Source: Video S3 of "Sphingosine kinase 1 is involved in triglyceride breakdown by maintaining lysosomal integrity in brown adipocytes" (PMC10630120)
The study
The authors examine what sphingosine kinase 1 (SphK1), an enzyme that makes sphingosine 1-phosphate (S1P), does in mouse brown fat, using knockout mice, cultured brown adipocytes and drugs that act on S1P synthesis or breakdown.

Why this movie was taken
It is one of three (Videos S1-S3) comparing untreated primary mouse brown adipocytes with cells given PF-543 (10 µM, SphK1 inhibitor) or 4-DP (100 µM, inhibitor of the S1P-degrading enzyme Sgpl1) for 3 h before imaging. The file has no treatment label; from the order in the text it is probably the 4-DP movie, but this is unsure. The cells are probably wild type. Red: LAMP1-mCherry, a transfected lysosome marker. Green: BODIPY 493/503, a dye for lipid droplets. Single panel, live spinning-disk confocal imaging at 37°C, images every 10 s; the printed clock runs from 0:00 to 5:00 (read as min:s). There are 91 video frames, so some may be interpolated. Scale bar 20 µm.

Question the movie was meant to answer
How do the lysosomes look and move over time in cells under this condition?

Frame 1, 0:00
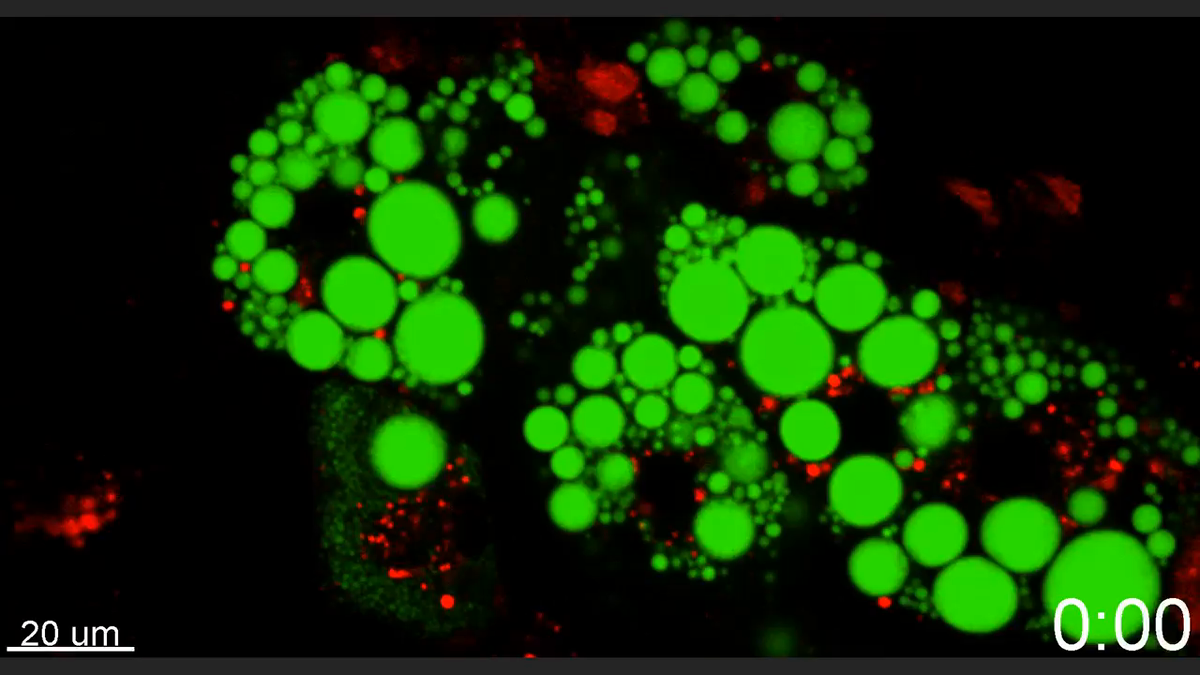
These are cultured brown adipocytes, which store triacylglycerol in many droplets and, when stimulated, break it down to fuel heat production in their mitochondria (unlabelled here). BODIPY shows cells heavily loaded, with droplets from about a micrometre to more than 15 µm across. One cell differs, holding a single large droplet among a haze of tiny ones, perhaps because it is at another stage of lipid storage.

LAMP1-mCherry marks lysosomes, acidic compartments that degrade material delivered by endocytosis and autophagy. Their breakdown of sphingolipids releases sphingosine, which SphK1 can phosphorylate to S1P; Sgpl1, in the ER, then cleaves S1P irreversibly. If this is the 4-DP movie, three hours of Sgpl1 block should have let S1P build up, and the test is whether lysosomes change in form or movement.

At this moment the lysosomes are mostly compact spots up to about 2 µm, some clustered or elongated. They occupy cytoplasm left between droplets, often beside dark rounded areas that are probably nuclei, so the droplets may limit their routes. None is clearly a swollen, hollow vacuole. Spot number varies between cells, which may partly reflect uneven transfection. Broad, diffuse LAMP1 patches outside the droplet-filled cells could be other cells or out-of-focus material. Motility cannot be judged yet.

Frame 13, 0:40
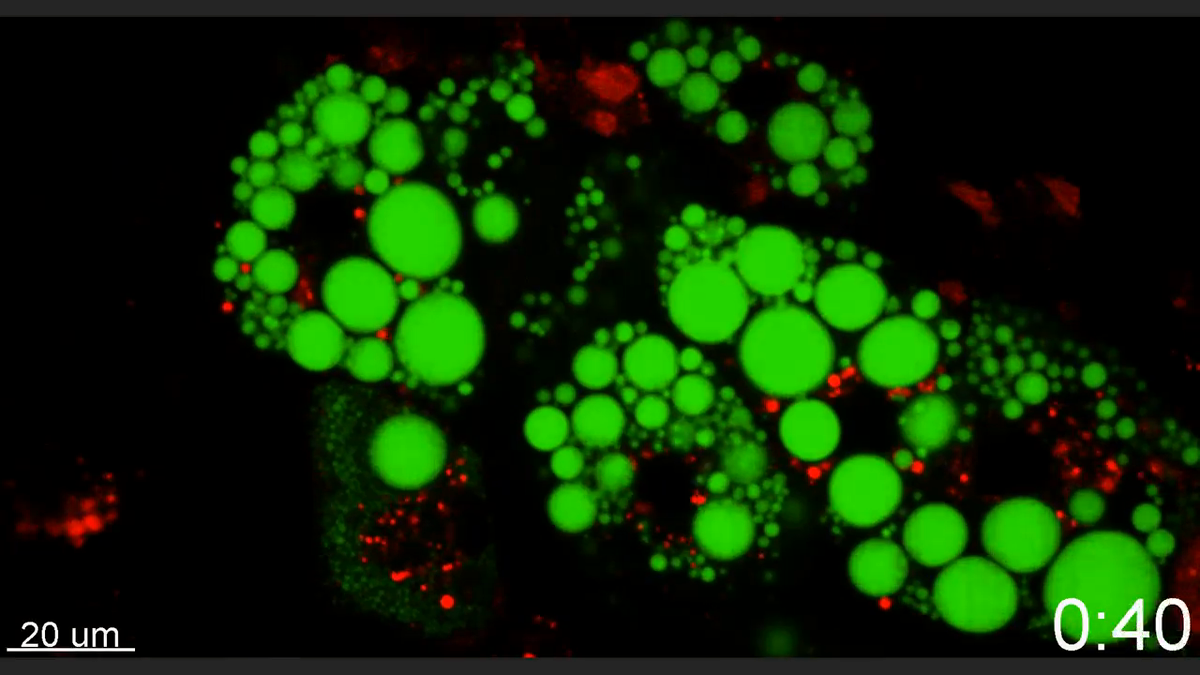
Over these 40 seconds most lysosomes stay in the same neighbourhood and only jostle locally, but one makes a short run. Near the outer edge of the right-hand adipocyte, a small lysosome resting against a small droplet dims, then leaves it at about 0:33 and moves roughly 1.5 µm inward, toward the perinuclear cluster, by 0:40. In the cluster itself, LAMP1 spots packed beside the probable nucleus change their spacing and brightness, yet the group stays put. In the single-droplet cell, small spots shift by up to about a micrometre, while the largest lysosome is nearly still. Spots wedged between big droplets hardly move.

In other cells, kinesin and dynein carry lysosomes along microtubules in short runs between pauses. The inward move fits such a run at about 0.2 µm/s, although its direction alone does not identify dynein; the smaller shifts could be passive jiggling. Crowding droplets or tethering to other organelles probably restrain the still ones. With a few seconds between frames in one thin plane, leaving focus would still look like a spot vanishing.

The droplets keep their size and packing, so no fusion or rapid lipid loss is evident. No lysosome visibly swells, and any effect of treatment needs the companion movies.

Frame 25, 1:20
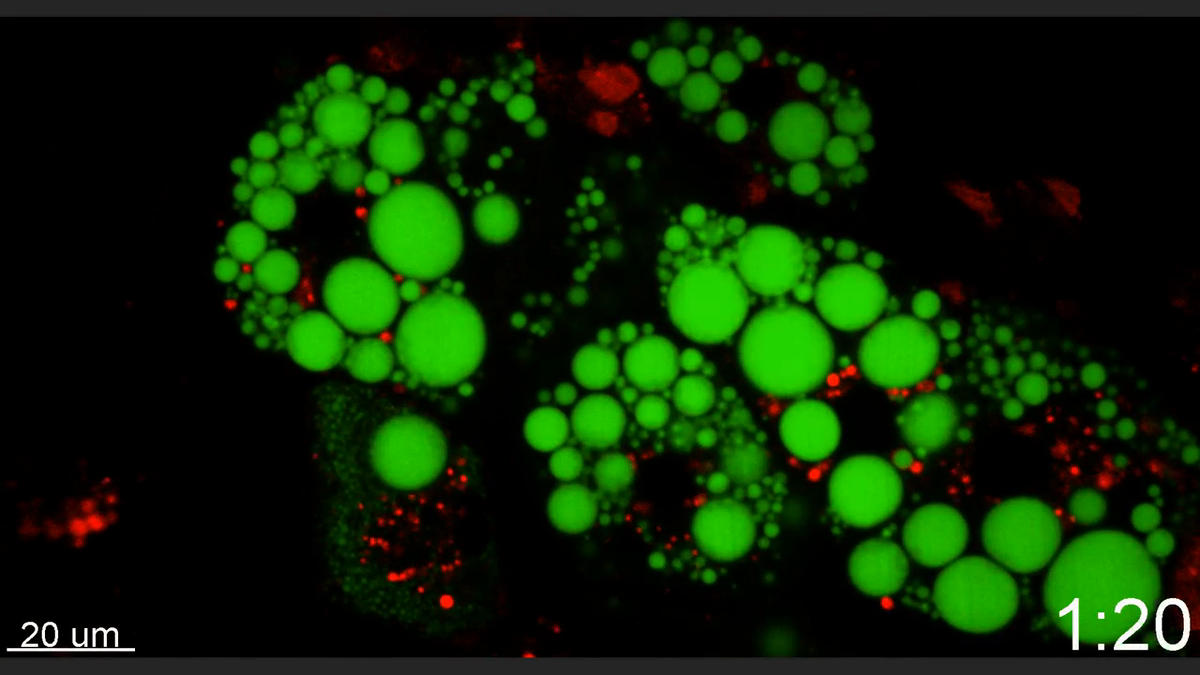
The lysosomes keep remodelling their arrangement locally without being redistributed across the cell. In the right-hand adipocyte, the brightest LAMP1 patch on the outer side of the perinuclear cluster loses about half its brightness between roughly 0:50 and 1:10, while a neighbour beside it stays bright. It could have broken up into smaller lysosomes or left the thin confocal plane. On the opposite side of that nucleus, where one spot had been prominent, a few neighbours become clearer from about 1:03. One was already faintly present at 0:40 and brightens almost in place, which favours a rise into focus over travel along microtubules; another, appearing later beside it, could be either. A bright lysosome among the large droplets of the adjoining cell fades without moving away, again more likely by leaving focus than by being lost.

In the single-droplet cell the small lysosomes change position by a micrometre or less while the largest stays anchored. In another cell type, swelling lysosomes reduced their random motion but not their motor-driven speed (PMC3908945), so size, tethering or crowding could explain this.

The droplets hold their size and packing, and no lysosome clearly swells, so any lipid turnover is too slow or too small to show here.

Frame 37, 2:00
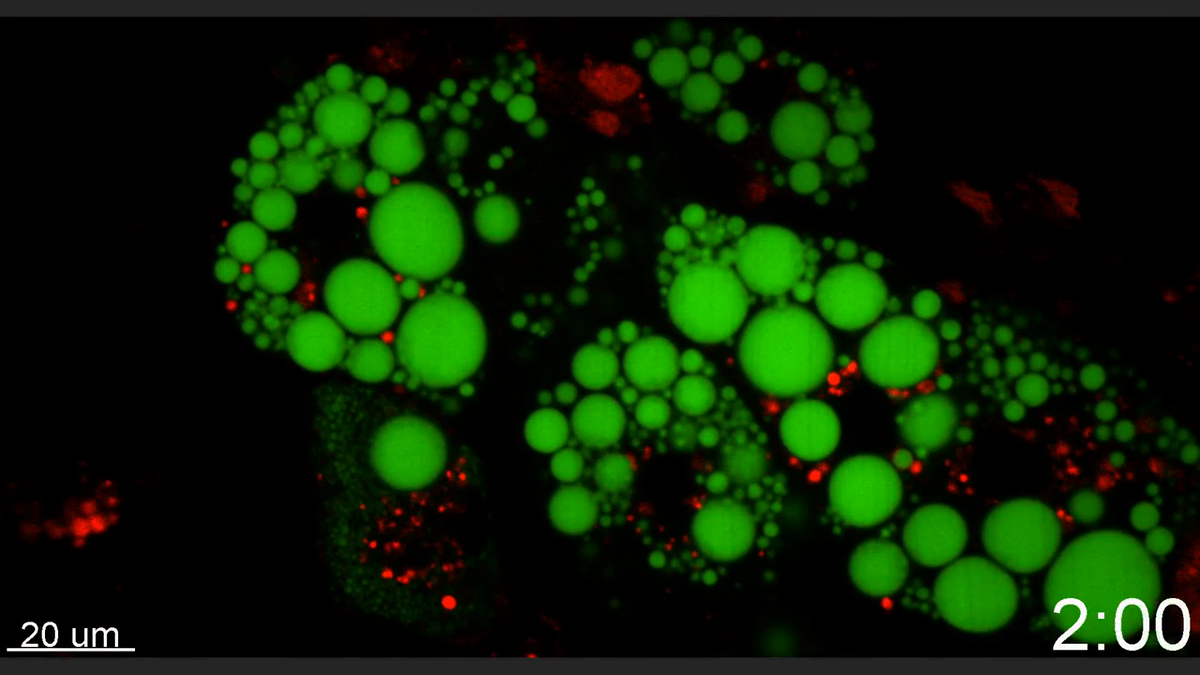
The lysosomes are still being rearranged within local neighbourhoods, and the single-droplet cell shows this well. Its small LAMP1 spots adopt a new pattern, and a short streak along their lower margin now looks more like separate dots. A streak could be neighbouring lysosomes lying together, a tubular lysosome or one that moved during exposure, so this is not evidence of fission. Its largest lysosome again barely moves.

Two lysosomes beside droplets behave differently. In the left-hand adipocyte, a weak LAMP1 patch against a droplet of a few micrometres brightens about twofold between 1:40 and 1:50 and then stays, pressed to the droplet's side. A lysosome settling there or rising into focus would both fit, and contact does not show lipid digestion. In the right-hand adipocyte, a small lysosome that has rested among the outer droplets since the start fades by about 1:53, so it has either left its site or dropped out of the focal plane.

On the far side of that cell's nucleus, the recently clarified spots are still there, shuffling slightly. The larger cluster opposite changes internally but keeps its territory, and lysosomes wedged between droplets stay lodged.

Droplets and lysosomes show no clear change in size, so neither lipid loss nor lysosomal swelling is evident over these 40 seconds.

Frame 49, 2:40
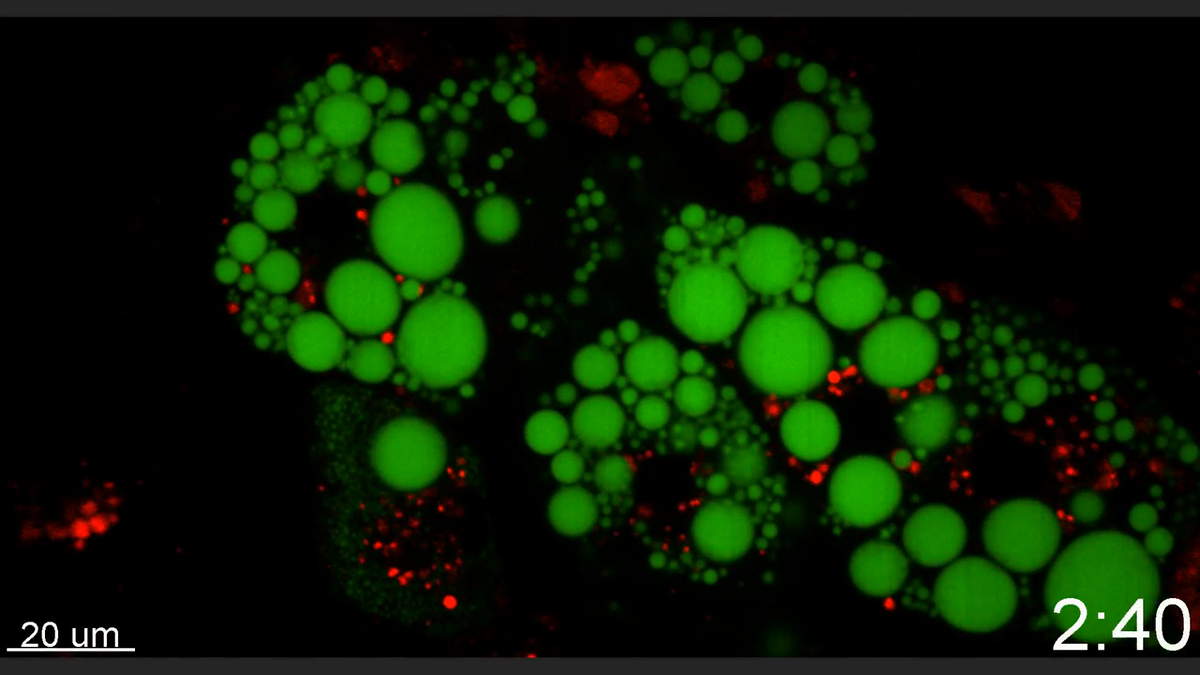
A lysosome returns to its resting place rather than arriving at a new one. Among the small droplets outward of the right-hand adipocyte's perinuclear cluster, the LAMP1 spot that faded before 2:00 is back by about 2:07, within half a micrometre of where it had sat since the start of the recording, and it then drifts by less than a micrometre to 2:40. The simplest reading is one lysosome that dipped out of the thin confocal plane for about fifteen seconds, which points to a lasting anchorage. Departure and replacement by another lysosome cannot be fully excluded. Tethering or trapping between droplets would explain its long stay; sitting beside a droplet does not show that it is digesting lipid.

The main cluster keeps reshuffling, and the smaller group across the nucleus holds its place. In the left-hand adipocyte, the LAMP1 patch that brightened against its droplet stays pressed there. In the single-droplet cell, small lysosomes change spacing by a micrometre or less around an anchored large one. Droplets and lysosomes still show no clear size change, so any lipid loss or swelling remains below what is visible here.

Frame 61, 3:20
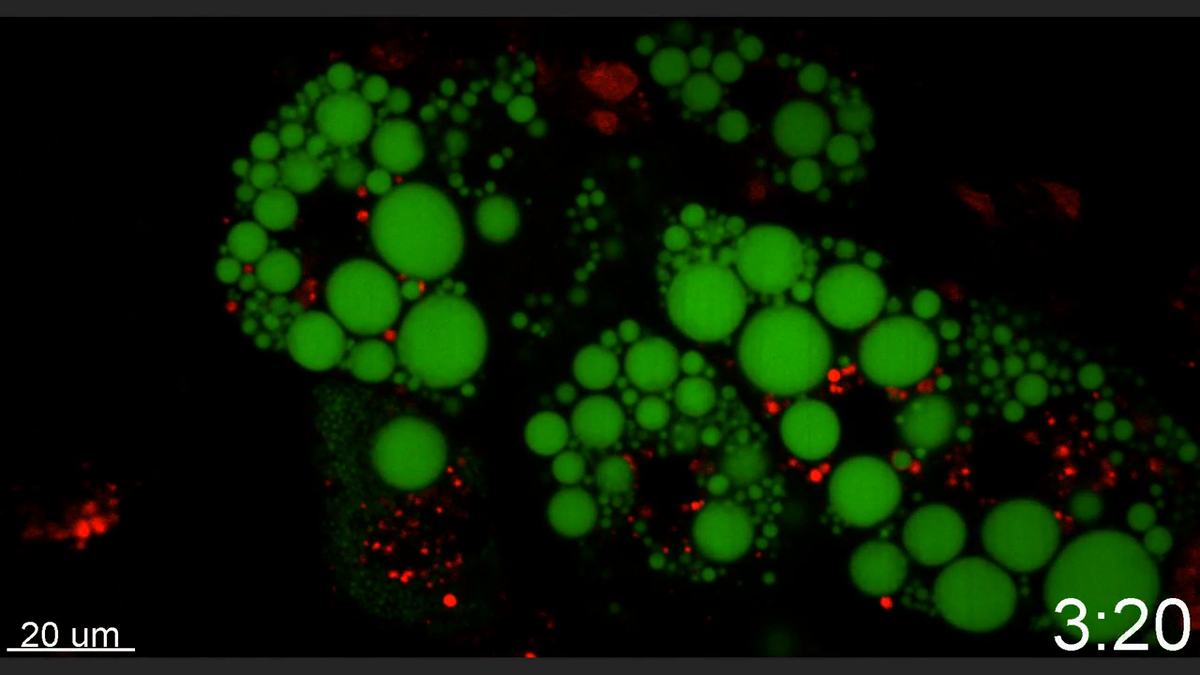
Two small lysosomes now make runs that can be followed from frame to frame. In the single-droplet cell, one moves across the middle of the LAMP1 field from about 2:47, covering some 2.6 µm in 20 seconds, and then slows and settles by 3:20. At the margin of the adjoining large-droplet cell, another travels nearly 3 µm between about 2:50 and 3:10 and stops against a larger lysosome. Both keep one general direction and then halt, as expected of motor-driven transport, although their average of about 0.15 µm/s is slower than the roughly 0.6 µm/s of directed runs measured in another cell type (PMC3908945). Whether the second one exchanges contents with the lysosome it meets cannot be seen.

Most others stay where they were. The small lysosome beside the outer droplets of the right-hand adipocyte remains within about a micrometre, so tethering or trapping is likely, and the perinuclear cluster behind it reshuffles without spreading.

In the adjoining cell, a droplet just under 3 µm across is edged by LAMP1 signal, as it has been since 0:00, with a bright lysosome beside it. A lysosome could be wrapped partly around it, or the droplet could lie inside a lysosomal membrane, as in lipophagy. Signal overlapping in depth could look the same. The droplet does not shrink, so its digestion is not shown.

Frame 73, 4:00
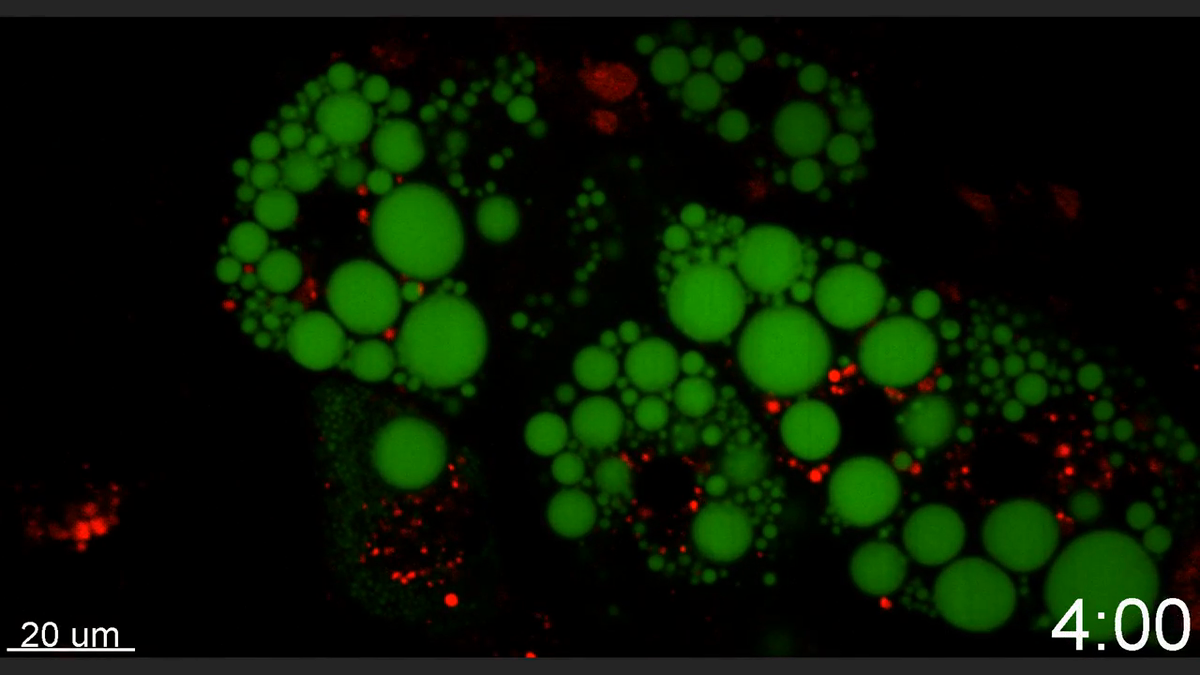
The clearest change is in the central adipocyte with many mid-sized droplets, where lysosomes gather and travel along the edge of the probable nucleus. A touching pair lies there at 3:20. Between about 3:33 and 3:37 a third bright lysosome appears on the nuclear edge some 2 µm from the pair, after fainter signal nearby, and the smaller member of the pair fades by about 3:53. What remains looks like a stacked pair, but one partner has been replaced. The newcomer could have moved in along perinuclear microtubules or risen into focus. On the opposite side of the same nucleus, the path of a small lysosome is visible: it slides along the nuclear margin by nearly 3 µm between about 3:40 and 4:00, roughly 0.13 µm/s, which fits a slow motor-driven run. The neighbouring droplets hardly move, so the whole cell has not shifted.

The roughly 3 µm droplet in the neighbouring cell keeps its LAMP1 edging without visible shrinkage. Persistence favours stable contact or enclosure over a chance encounter, but does not show lipophagy. In the right-hand adipocyte, the outer lysosome also remains parked, while its perinuclear cluster reshuffles. In the single-droplet cell, the lysosome that ran earlier stays where it stopped. Lysosomes still show no clear swelling.

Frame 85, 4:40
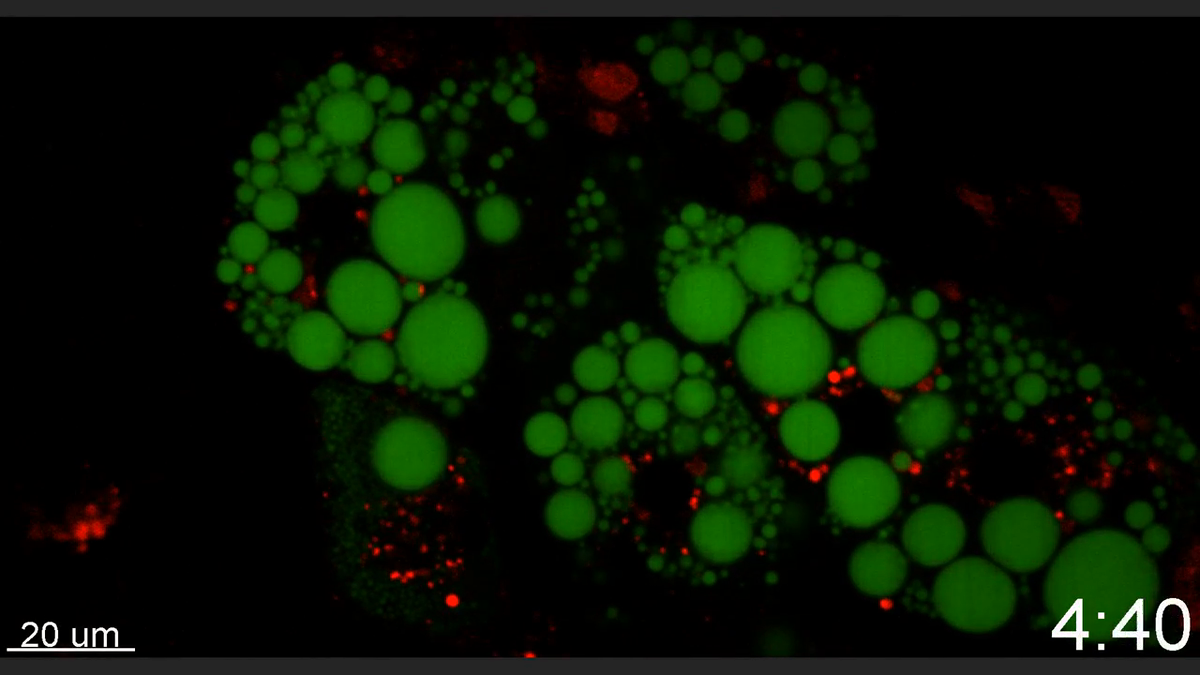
The lysosomes mostly hold their positions, and the long-parked ones stay parked. In the right-hand adipocyte, the LAMP1 spot beside the outer droplets keeps its place throughout, within about half a micrometre, which strengthens the case for tethering or trapping there. In the central adipocyte, the lysosome that slid along the nuclear margin moves less than a micrometre further by 4:10 and then rests, a run followed by a pause. The stacked pair opposite keeps its arrangement.

In the right-hand perinuclear cluster, one of the two brightest lysosomes dims by about a quarter from 4:20 to 4:40, while its neighbour stays bright. Neither visibly splits or leaves, so a small shift in depth is the simplest explanation.

The 3 µm droplet keeps both its LAMP1 edging and its size. Between two large droplets of the same cell, a LAMP1 patch loses about a third of its brightness and now shows BODIPY signal overlapping it. Lipid within a lysosome could look like this, but so could a small droplet lying above or below, so neither uptake nor digestion is shown. The single-droplet cell's large lysosome remains anchored, and no lysosome clearly swells.

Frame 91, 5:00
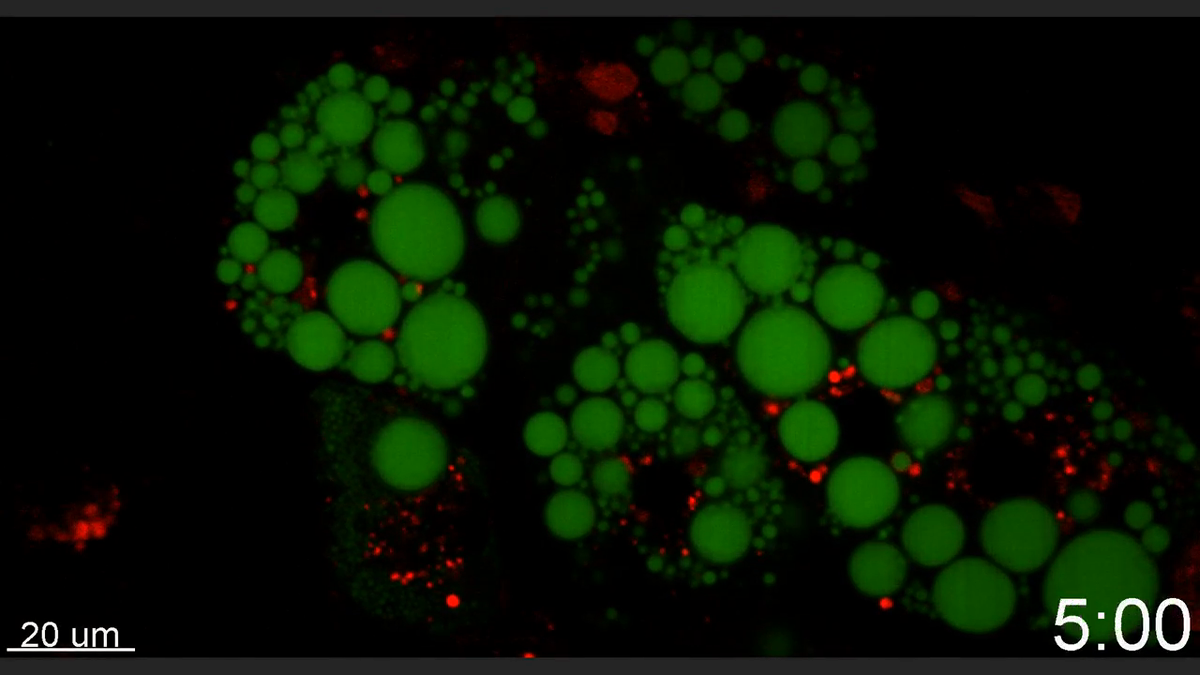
The lysosomes end the recording as they began, shuffling within their territories. In the right-hand adipocyte, the perinuclear LAMP1 cluster keeps its layout over these 20 seconds: its two brightest lysosomes still lie on the nucleus-facing side, and the one that had dimmed recovers most of its brightness. That recovery in place favours a small movement in depth over dispersal or fusion. The spot beside the outer droplets is still at the site where it was first seen at 0:00, having gone out of view only briefly near 2:00. In the single-droplet cell, small lysosomes rearrange slightly around the still-anchored large one.

The 3 µm droplet keeps its LAMP1 edging and its size, favouring lasting contact or enclosure without showing digestion. Across five minutes, no cell visibly loses lipid, swells its lysosomes into hollow vacuoles or redistributes them. Lysosomes therefore remain locally mobile in this condition, mostly moving a few tenths of a micrometre in 20 seconds, with rare runs of 2–3 µm. Motor-driven runs, tethering and crowding probably explain the mixture. Whether S1P metabolism altered their size or speed requires labelled companion movies and matched tracking of many cells.

